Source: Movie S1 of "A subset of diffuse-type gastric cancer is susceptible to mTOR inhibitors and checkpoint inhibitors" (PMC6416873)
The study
The authors set up patient-derived xenograft (PDX) lines from human diffuse-type gastric cancers, grow the dissociated xenograft cells in primary culture, characterise them, and search for drugs that act on their growth.

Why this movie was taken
It is part of the basic description of how the PDX cells look in culture. It shows cells of one line, HGC-3, from a diffuse-type gastric cancer. The related still image is a phase contrast micrograph of HGC-3 cells kept in culture for weeks; the movie appears to be the same kind of view. No drug treatment, genetic change or fluorescent marker is mentioned for it. The green colour covers the whole field and is not explained; it should not be read as a reporter. Single panel, 320 by 240 pixels, 160 frames (about 120 distinct). No clock or scale bar is printed; the frame interval, total duration, exact culture day and medium are not stated. The paper refers to a still figure for the scale.

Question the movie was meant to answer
What do HGC-3 cells look like in long-term primary culture, how are they arranged, and does anything in the field move?

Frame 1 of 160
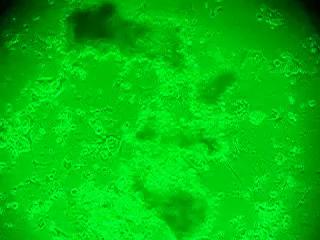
HGC-3 cells come from a diffuse-type gastric cancer that was passaged as a xenograft, dissociated, and kept in primary culture. In normal stomach epithelium, cadherin junctions and a basement membrane hold cells in polarised glands. Diffuse-type cancers often weaken that adhesion, commonly through loss of E-cadherin function, so their cells tend to grow singly or in poorly ordered groups. Whether HGC-3 carries such a defect cannot be told from this view.

Here the culture is uneven and gland-free: cells gather in irregular, granular patches that run into one another, with smooth, apparently cell-poor ground between them, and small rounded, refractile cells lie singly or in little clusters. These round bodies could be loosely attached living cells, dividing cells or dying ones. The large dark, blurred masses are probably thick multicellular aggregates or debris lying outside the focal plane. A few thin, straight lines beside the patches may be cell processes or stretched matrix; mouse stromal cells carried over from the xenograft are possible too.

The contrast is optical, so brightness does not report gene expression. One frame cannot show motility. The next frames will test whether cells crawl, contract or beat cilia, or whether material merely drifts in the medium.

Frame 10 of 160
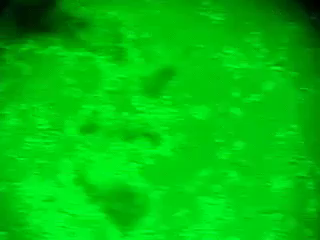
The HGC-3 culture stays still until the dish is moved. Up to about frame 7 the patches, rounded cells and thin lines hold their places and shapes, with no visible beating, contraction or drift. The whole field then slides sideways together while the dark edge of the illumination stays put. This is the stage being moved, not collective migration, and the streaks are motion blur.

The move gives a crude test of attachment. The large dark masses travel with the cell patches and keep their spacing, so they belong to the culture or its dish rather than to dirt in the optics. They are probably aggregates resting on or anchored to the cell layer, since freely floating clumps would tend to lag or swirl. The blur hides whether individual rounded cells loosen.

The stillness does not show that the cells are non-motile: the smear suggests ordinary-speed video, and epithelial cells usually crawl micrometres per hour to about a micrometre per minute, too slowly to register here.

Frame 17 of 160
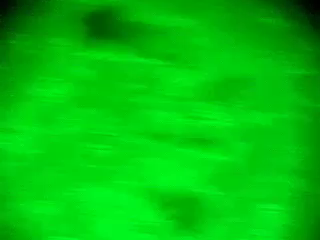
HGC-3 cells in the flat layer hold their places through the jolt, but the thick dark masses do not: they sway. When the dish stops (frames 11 to 15), the single rounded cells and small clusters around them stay fixed, while the elongated mass and the largest mass swing back and forth along the direction of travel. The excursion is up to about half a cell width, largest at the free end of the elongated mass. The masses are therefore probably held at their base, by cells or matrix, with their upper parts free in the medium. Timing right after the stop points to passive swaying, not contraction.

The rounded cells outside the masses neither lag nor tumble, so they probably adhere to the dish, to matrix or to neighbours. A gentle move cannot measure how strongly, or tell living cells from dying ones that have settled.

One thin line now looks less like a cell process than I suggested: it runs almost straight past many cells, so a scratch in the plastic or a fibre is more likely. From frame 16 the dish slides back the opposite way, faster, and blur hides the cells.

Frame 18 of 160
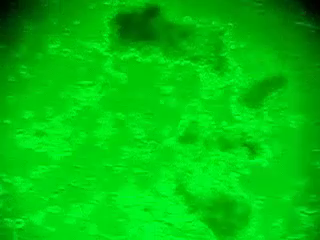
The thick HGC-3 masses run ahead of the attached cells as the dish slows. Their base travels with the culture, but the largest mass leads the surrounding cells by nearly half a cell width, and the free end of the elongated mass leads by about a full one, in the direction of the slide. The single cells and patches outside the masses keep their spacing to one another. An overshoot like this is expected of tall, flexible tissue tethered below and carried on by its own and the fluid's momentum; active movement is not needed to explain it.

The clearer view shows how the masses relate to the cells. Granular, refractile material, probably cells, borders the largest mass and lies around several smaller ones, with a ragged edge against smooth ground. This favours multicellular aggregates over loose debris: cells probably stay joined to one another and rise off the dish, and the thickness blocks or scatters light. Dead cells, mucus or matrix could also darken them.

The smooth gaps may be bare plastic or very flat cells. The patchy cover suggests that the cells have not formed an even epithelial sheet, but it does not show whether their adhesion is defective.

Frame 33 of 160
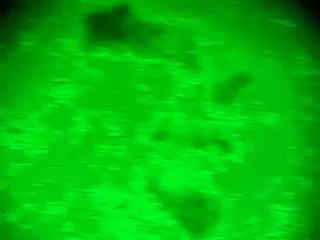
The thick HGC-3 masses swing like a tethered frond after the dish stops, while the cells of the flat layer stay put. In frame 19 the largest mass trails the attached cells by about half a cell width, in frames 20 and 21 it leads, in frame 22 it trails again and in frame 23 it leads; the swings then shrink, with only small ones left by about frames 27 to 31. The free end of the elongated mass swings farthest, by up to about one cell width. Swaying that starts with the stop and dies away is passive movement in the medium, not beating or contraction.

The swing also shows what is joined to what. The largest mass with its scalloped edge, its paler shoulder, the elongated mass, the granular patch bearing the small dark clumps and the lowest mass all move in step, as one branched raised body. Cells in it must hold to one another, directly or through matrix or mucus.

The crowded rounded cells, singles and short chains outside it keep their positions and shapes, with no division, spreading or detachment visible. One larger ring-shaped outline lies among these attached cells beside a thin spindle-like feature; a signet-ring cell cannot be identified at this resolution. By frame 33 the dish is sliding again, now the opposite way, and blur hides the cells.

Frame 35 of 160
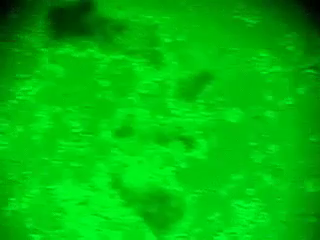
The HGC-3 cells did not rearrange over these frames. The dish is still sliding in the same direction, but more slowly by frame 35, and the attached patches and smooth gaps keep their spacing.

The raised masses travel almost as far as the attached cells beside them, leading or trailing by only a small fraction of a cell width, which the blur makes uncertain. This does not contradict the swaying seen after the last stop: a flexible body tethered at its base should keep close to the dish during a fairly steady slide and swing mainly when the speed changes abruptly.

As the slide slows, scattered refractile bodies, probably single cells or small groups, become clearer on the smoother ground beyond the crowded patches. Cell density thus varies across this culture, which could reflect uneven seeding, local growth or cell loss; these frames cannot separate them.

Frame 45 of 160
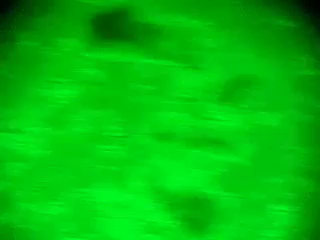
The attached HGC-3 cells stay in place through another pause, and the raised masses sway only gently, because the dish creeps to rest instead of stopping abruptly. Between frames 36 and 40 the field still drifts by about two cell widths, and the largest mass and the elongated one trail or lead the cells by up to about a quarter of a cell width; by frames 41 to 43 they are still. Weaker swaying after a softer stop is what a passive, tethered body would show. No cell in the flat layer visibly divides, detaches or beats. By frame 45 the dish is moving fast in the opposite direction, and blur hides how the masses respond.

The pause shows that the cells are not scattered at random: beaded rows of refractile cells border some of the smooth areas. Cells may have gathered at the rims of clearings, or at the edges of very flat cell islands that give little contrast; the frames cannot tell which. A thin, short line crosses smooth ground beyond the small dark clumps. It could be a cell process, a matrix strand or a scratch, and it does not visibly extend or retract.

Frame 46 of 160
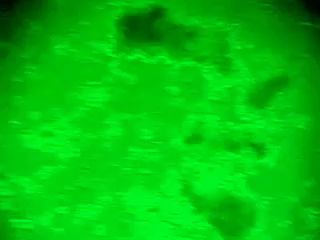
The flat layer of HGC-3 cells did not rearrange over this single step. The dish is still sliding in its new direction but more slowly, and the raised masses go the same way; the free end of the elongated mass appears to lead the attached cells slightly, as it did when the previous slide in this direction slowed, although the remaining smear makes the amount uncertain. No mass tears loose.

The clearer view shows the border of the largest mass, where a scalloped, refractile rim separates it from smooth ground. In the earlier stop this rim swung with the mass behind it, so it is probably the edge of the raised body and not a row of cells fixed to the dish. Cells that hold to one another more firmly than to the dish could lift at such an edge, as could a thick sheet that has partly retracted or peeled. The rim does not advance or retract as a growing edge would here, so the frames cannot show which process formed it.

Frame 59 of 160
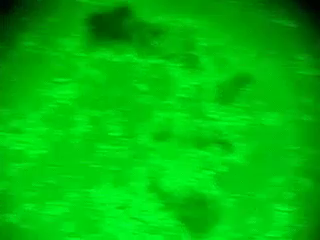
The raised HGC-3 body swings again when the dish stops. From frame 47 to 48 the largest mass and its scalloped rim move from trailing the attached cells to leading them, a change of about half a cell width, and the free end of the elongated mass swings farther. Smaller swings follow and fade by about frames 52 to 56, while rounded cells and clusters in the flat layer keep their places, with no visible division, beating or detachment. Repeating after a second abrupt stop and fading each time, the motion is passive swaying of tissue held at its base. The dish then slides back the other way and blurs the view by frame 59.

The sharper view corrects my reading of the rim: its scallops are wider than nearby single rounded cells, so each is probably a lobe of several cells or a fold in the raised sheet's edge. The curved strand at its corner resolves into a granular clump, which stays with the attached cells while the rim swings past it. Small, ring-like cells lie in loose clusters beyond the clearing, so a cohesive raised body and loosely grouped attached cells coexist.

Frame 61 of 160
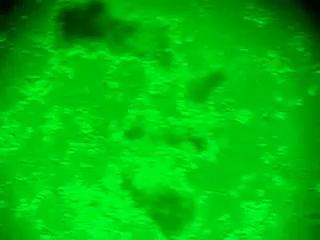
The attached HGC-3 cells did not visibly rearrange here, but the raised body does not move quite in step with them. The dish slides the same way, more slowly, and between frames 60 and 61 the cells travel a little more than one cell width; the largest mass covers about a fifth less, and the free end of the elongated mass less again. This fits flexible tissue that responds late to changes of speed, although smear limits the precision.

The clearer view shows that the smooth area below the rim is not one open gap. A broken row of refractile bodies, probably single cells and small clumps, runs down from it and partly divides it into two rounded bays. This row stayed fixed through earlier stops while the rim above it swung, so the bays are bordered by two different structures: raised tissue on one side and attached cells on the other. The smooth ground may be bare plastic, or a very flat, low-contrast cell island with rounded cells around its edge. The attached border neither advances nor retracts, so these frames cannot decide.

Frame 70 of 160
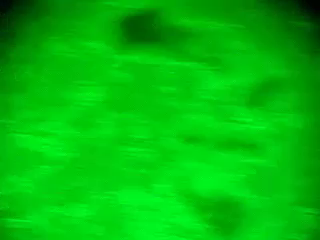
HGC-3 cells in the flat layer keep their arrangement as the dish creeps to a brief rest, about frames 63 to 67, with no visible beating, division or detachment. The largest and elongated masses sway slightly against them, by up to about a quarter of a cell width, weaker than after the abrupt stops. By frames 69 and 70 the dish is sliding quickly the opposite way and smear hides individual cells.

The rest shows how crowded and open areas lie together. Granular, probably cell-dense material borders the second bay between the largest mass and the small dark clumps, but in earlier swings most of it stayed with the attached cells. The raised body instead connects the two by way of the elongated mass, passing around this patch. A thick tissue thus probably arches beside and partly over a lower layer of cells. Local growth with cell-cell adhesion could build it, as could peeling of a once broader layer.

The larger ring-shaped outline, which belongs to the attached layer, looks bumpy. This weakens my reading of one flattened or vacuolated cell: a small cluster is also possible, but a gland-like lumen cannot be claimed at this resolution.

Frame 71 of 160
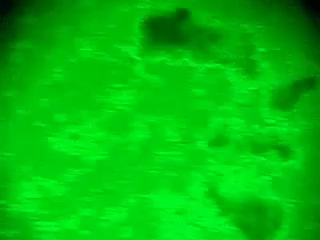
HGC-3 cells did not visibly rearrange in this step. The dish keeps sliding in its reversed direction but more slowly, so the scalloped rim, the curved clump at its corner and the broken row across the clearing reappear in their familiar arrangement. The raised masses shift the same way by broadly similar distances, and none visibly tears loose. The smear is still too strong to judge small lags, beating or changes in cell shape.

The clearer view suggests that the largest mass is uneven in thickness. A very dark, blurred core grades into a paler shoulder on one side, while the refractile rim beneath is sharper. Probably the rim is a thinner edge lying near the focal plane, though it has swung with the core and so is not fixed to the dish, and the core is a thicker heap of cells that blocks more light. Trapped dead cells or matrix could also darken the core. In other thick cell aggregates, poor oxygen and nutrient supply can kill inner cells, but that cannot be tested here.

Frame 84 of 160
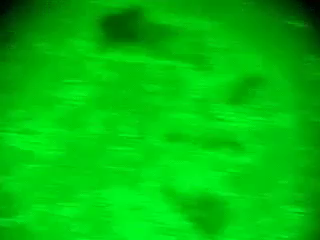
The raised HGC-3 body swings strongly as the dish stops and then settles, while the attached cells hold still. The largest mass trails the cells by about half a cell width in frame 72, leads in frame 73, trails in 74, leads slightly in 76, trails in 77 and is nearly at rest from 78; its paler shoulder and scalloped rim swing with it. No cell in the flat layer visibly beats, divides, spreads or detaches. A swing that alternates every frame or two and fades is a passive response to the stop. The dish starts back the opposite way around frame 82 and moves fast by frame 84, when smear hides small lags.

The rest also shows where the raised body ends. From the rim's corner a granular strand leads to a wedge-shaped patch, and a row of ring-like cells continues from the patch toward a larger crowded area. Wedge and attached cells stay fixed while the rim swings, and the strand moves only slightly, so it may be part of the attachment between the two, but a direct join is not resolved. The wedge's nearly straight upper edge could be a strand under tension or a scratch along which cells settled; it does not change shape, so active pulling is not shown.

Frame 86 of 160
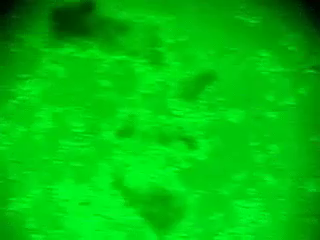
The attached HGC-3 cells did not visibly rearrange here. The dish is still sliding the same way but slowing, so the scalloped rim, the two bays and the broken row of refractile bodies between them reappear in their earlier arrangement. The raised masses go along within a fraction of a cell width, and smear hides whether they lag; they need not, because they have swung most when the dish stops.

The clearer view shows that the lowest mass is not a simple round clump: it tapers into a narrow arm running along the edge of a bright, granular, probably cell-dense patch. In earlier stops the mass, the arm and this granular patch swung in step, so the arm is probably a thick ridge or fold within the raised sheet and not a bridge to the attached layer. It shows no clear bending or shortening here, so contraction is not supported, and the remaining smear would hide small changes.

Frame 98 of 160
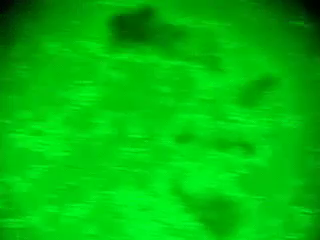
The raised HGC-3 body sways briefly after this stop and then settles, while the attached cells keep their arrangement. In frame 87 the largest mass trails the cells by about a third of a cell width, and small swings of alternating direction fade over frames 88 to 92; the elongated mass does the same, with the widest excursion at its free end. No cell in the flat layer visibly beats, divides or detaches through frame 94. The dish then reverses: it has started moving by frame 96 and is fast by frame 98, when smear hides single cells.

The rest shows the second bay below the rim as a nearly complete arch of small, beaded refractile bodies, with a few more lying inside it. Its centre is therefore not entirely cell-free, if those bodies are cells rather than fragments. Cells could be collecting around a very flat island, or they could be left on the dish as a thicker layer lifted away; the arch neither widens nor closes, so neither is shown.

The large ring keeps a bumpy outline and granular contents. A small cell cluster fits this, although one large vacuolated or dying cell remains possible.

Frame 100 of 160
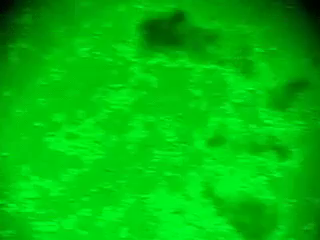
HGC-3 cells did not visibly rearrange here. The dish keeps sliding the same way but more slowly, so the scalloped rim, the broken row between the two bays and the beaded bodies below reappear in their earlier arrangement. The raised masses travel with the cells to within a small fraction of a cell width. Because they have swung mainly when the dish stops, this does not show that they are rigidly fixed, and the remaining smear would hide beating or small changes in cell shape.

The clearer view shows a small, dim, blurred spot inside the crowded attached patch across the clearing from the small dark clumps. In earlier stops it kept its place among the neighbouring cells while the raised masses swung. It may be a low heap firmly seated in the patch; a small gap among the cells or trapped debris could look similar, and no growth of the spot is visible.

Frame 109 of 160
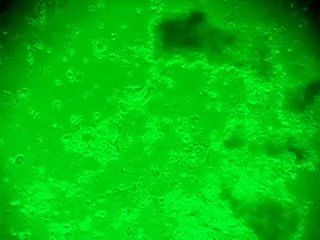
The raised HGC-3 masses overshoot once more as the dish comes to rest. In frame 101 the largest mass and its scalloped rim lead the attached cells by about a quarter of a cell width, in 102 and 103 they trail slightly, in 104 they lead, and the swing fades by about frame 106. The single ring-like cells and the beaded row between the bays stay fixed through frame 109, with no visible beating, division or detachment. The raised body therefore keeps its hold at the base through yet another stop, and its motion again fits passive swaying.

The dim spot in the crowded patch stays soft while the cells around it sharpen, but it does not sway with the masses. It is probably a low, firmly seated heap, a gap or trapped debris rather than another part of the raised body. Along the same patch's edge, fine lines meet in a branched, angular figure and continue onto smooth ground. They could outline a very flat, spread cell, either a cancer cell or a carried-over mouse stromal cell, so some smooth ground may not be bare. Matrix strands or scratches could look alike, and the lines neither extend nor retract.

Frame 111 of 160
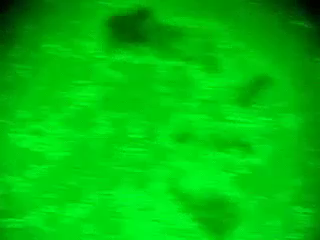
The attached HGC-3 cells did not visibly rearrange here; the dish starts sliding again at frame 110, now opposite to its last slide, and is much faster by frame 111. The raised masses are carried along with the cells, and any lag is too small to separate from the smear. None is left behind, so the body is tethered to the culture even though its upper parts are free to sway.

The paler shoulder of the largest mass trails off into a separate dim lobe on the side toward the elongated mass. In earlier stops the lobe, the shoulder and the elongated mass swung in step, without a still gap between them, so they are probably thick parts of one continuous raised tissue joined by a thinner layer of cells or matrix. The elongated mass swings farthest and may be the tallest or least supported part. Trapped debris could also darken the lobe.

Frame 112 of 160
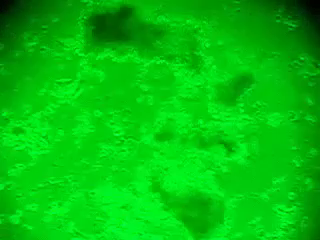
The attached HGC-3 cells did not visibly rearrange in this step. The dish keeps sliding the same way but more slowly, and the raised masses lie within a small fraction of a cell width of their resting places above the cells. The quick start therefore left no clear lag, though the remaining smear would hide slight bending or changes in single cells.

The clearer view bears on how the lobe and the elongated mass sit above the other cells. Granular, refractile material, probably cells, surrounds the lobe and continues down beside the second bay. Much of the patch beside the bay held still, or nearly so, in earlier stops, whereas the beaded flank below the elongated mass swung with it, if less. At least two levels of cells thus probably lie close together here: a raised, flexible tissue and a lower attached patch. Cells adhering to one another could keep the upper tissue in one piece; beads could also be fragments, and neither level visibly grows or contracts.

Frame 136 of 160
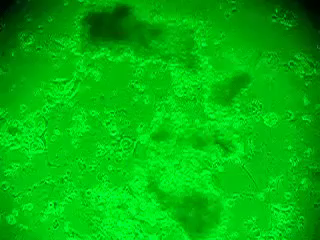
The raised HGC-3 body gives its last visible swing after this stop and then rests. In frame 113 the largest mass, its rim and the elongated mass are displaced from the attached cells by about a quarter of a cell width or more, in 114 they swing to the other side, and smaller swings alternate until they nearly vanish from about frame 120. The rest to frame 136 is the control for all the earlier swaying: with the dish still, the same tissue stays still. It is therefore moved by the dish and medium, not by its own contraction, and sustained beating large enough to resolve is unlikely. Single rounded cells and the beaded row between the bays keep their shapes and neighbours, with no division or detachment; slow crawling remains untested.

Below the elongated mass, a compact, nearly round body sits in focus, roughly twice as wide as nearby single cells. It stays with the attached cells during the swing. It is probably a small cluster in which cells hold to one another more than they spread; one swollen cell is possible.

The large ring encloses a smaller ring, as it already did in earlier rests. That reopens the possibility of a single vacuolated cell, or one cell inside another, alongside the cluster I favoured.

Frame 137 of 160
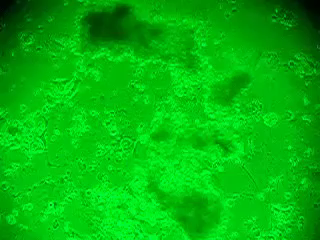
HGC-3 cells did not visibly change over this single step. The rounded cells and the beaded row between the bays keep their positions and shapes, and the raised body, whose swaying has died away, is still as well. One more still frame adds little about slow crawling or growth.

With the dish at rest, the small dark clumps on the granular patch below the second bay do not all look alike. Two are soft and rounded, whereas the one farthest along is a narrower, darker streak with a sharper edge. All three swung in step after earlier stops, and less than the largest mass, so they probably belong to a lower or better supported part of the raised tissue. The rounded ones could be local thickenings, and the streak a fold or crevice between crowded cells, or trapped dead material. It neither opens nor shortens, so active pulling by the cells around it is not shown.

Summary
HGC-3 cells form an uneven, gland-free culture with two parts. Single rounded cells, small clusters, rows and crowded granular patches stay fixed to the dish, to matrix or to one another. Among and partly above them rises one branched, thick body: the largest dark mass with its scalloped rim, the paler shoulder, the elongated mass, a granular patch with small dark clumps, and the lowest mass.

The dish slides nine times, reversing direction with each new slide (from about frames 8, 16, 32, 44, 57, 69, 82, 96 and 110). When it stops, the raised body swings back and forth against the attached cells and then settles, most clearly at frames 19–27, 47–52, 72–77 and 113–119. The largest mass moves by about half a cell width and the free end of the elongated mass by up to about one. It never tears loose, so it is tethered. With the dish still (frames 1–7 and about 120–160) it is still too. The attached cells keep their neighbours throughout, with no division, beating, spreading or detachment visible.

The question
The movie answers it largely. HGC-3 cells appear as rounded, refractile cells alone, in rows and clusters and in crowded patches with smooth ground between, beside a large raised tissue. Cell identity, viability and fine shape are not resolved.

What moves is the whole dish and, after each stop, the raised body, which sways passively. The timing, the fading and the stillness at rest argue against contraction or beating. Slow crawling, growth and division remain untested, because the frame interval is unknown and the clip is probably ordinary-speed video.

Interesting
1. The raised body swings as one piece, with its parts moving in step and its elongated end moving farthest. Its cells probably hold to one another, or to shared matrix or mucus, more firmly than to the dish. This is notable for a diffuse-type cancer, where weak cell-cell adhesion is common, but which molecules hold it is unknown. In a companion clip of MKN45 gastric cancer cells, captioned as showing kelp-like structures, a dark body also swings briefly after a stop. Confidence in swaying is high; in living cells throughout, low. Test with side-view or confocal sections, which would also rule out an optical shift of out-of-focus material, and with viability dye and E-cadherin, mucin and matrix staining.

2. The large ring in the attached layer encloses a smaller ring, visible from the first rest to the last. It could be a vacuolated cell, one cell inside another, or a small cluster. Confidence in any one is low. Test with membrane and nuclear dyes at high magnification, plus mucin staining for a signet-ring cell.

3. Smooth bays lie between the swaying rim and attached beaded cells, and fine branched lines cross smooth ground near a crowded patch. The bays could be bare plastic, ground left as the raised tissue peeled or retracted, or very flat cells, including carried-over mouse stroma. Confidence is low; scratches could explain the lines. Test with actin staining, human- and mouse-specific markers, and time-lapse over days.

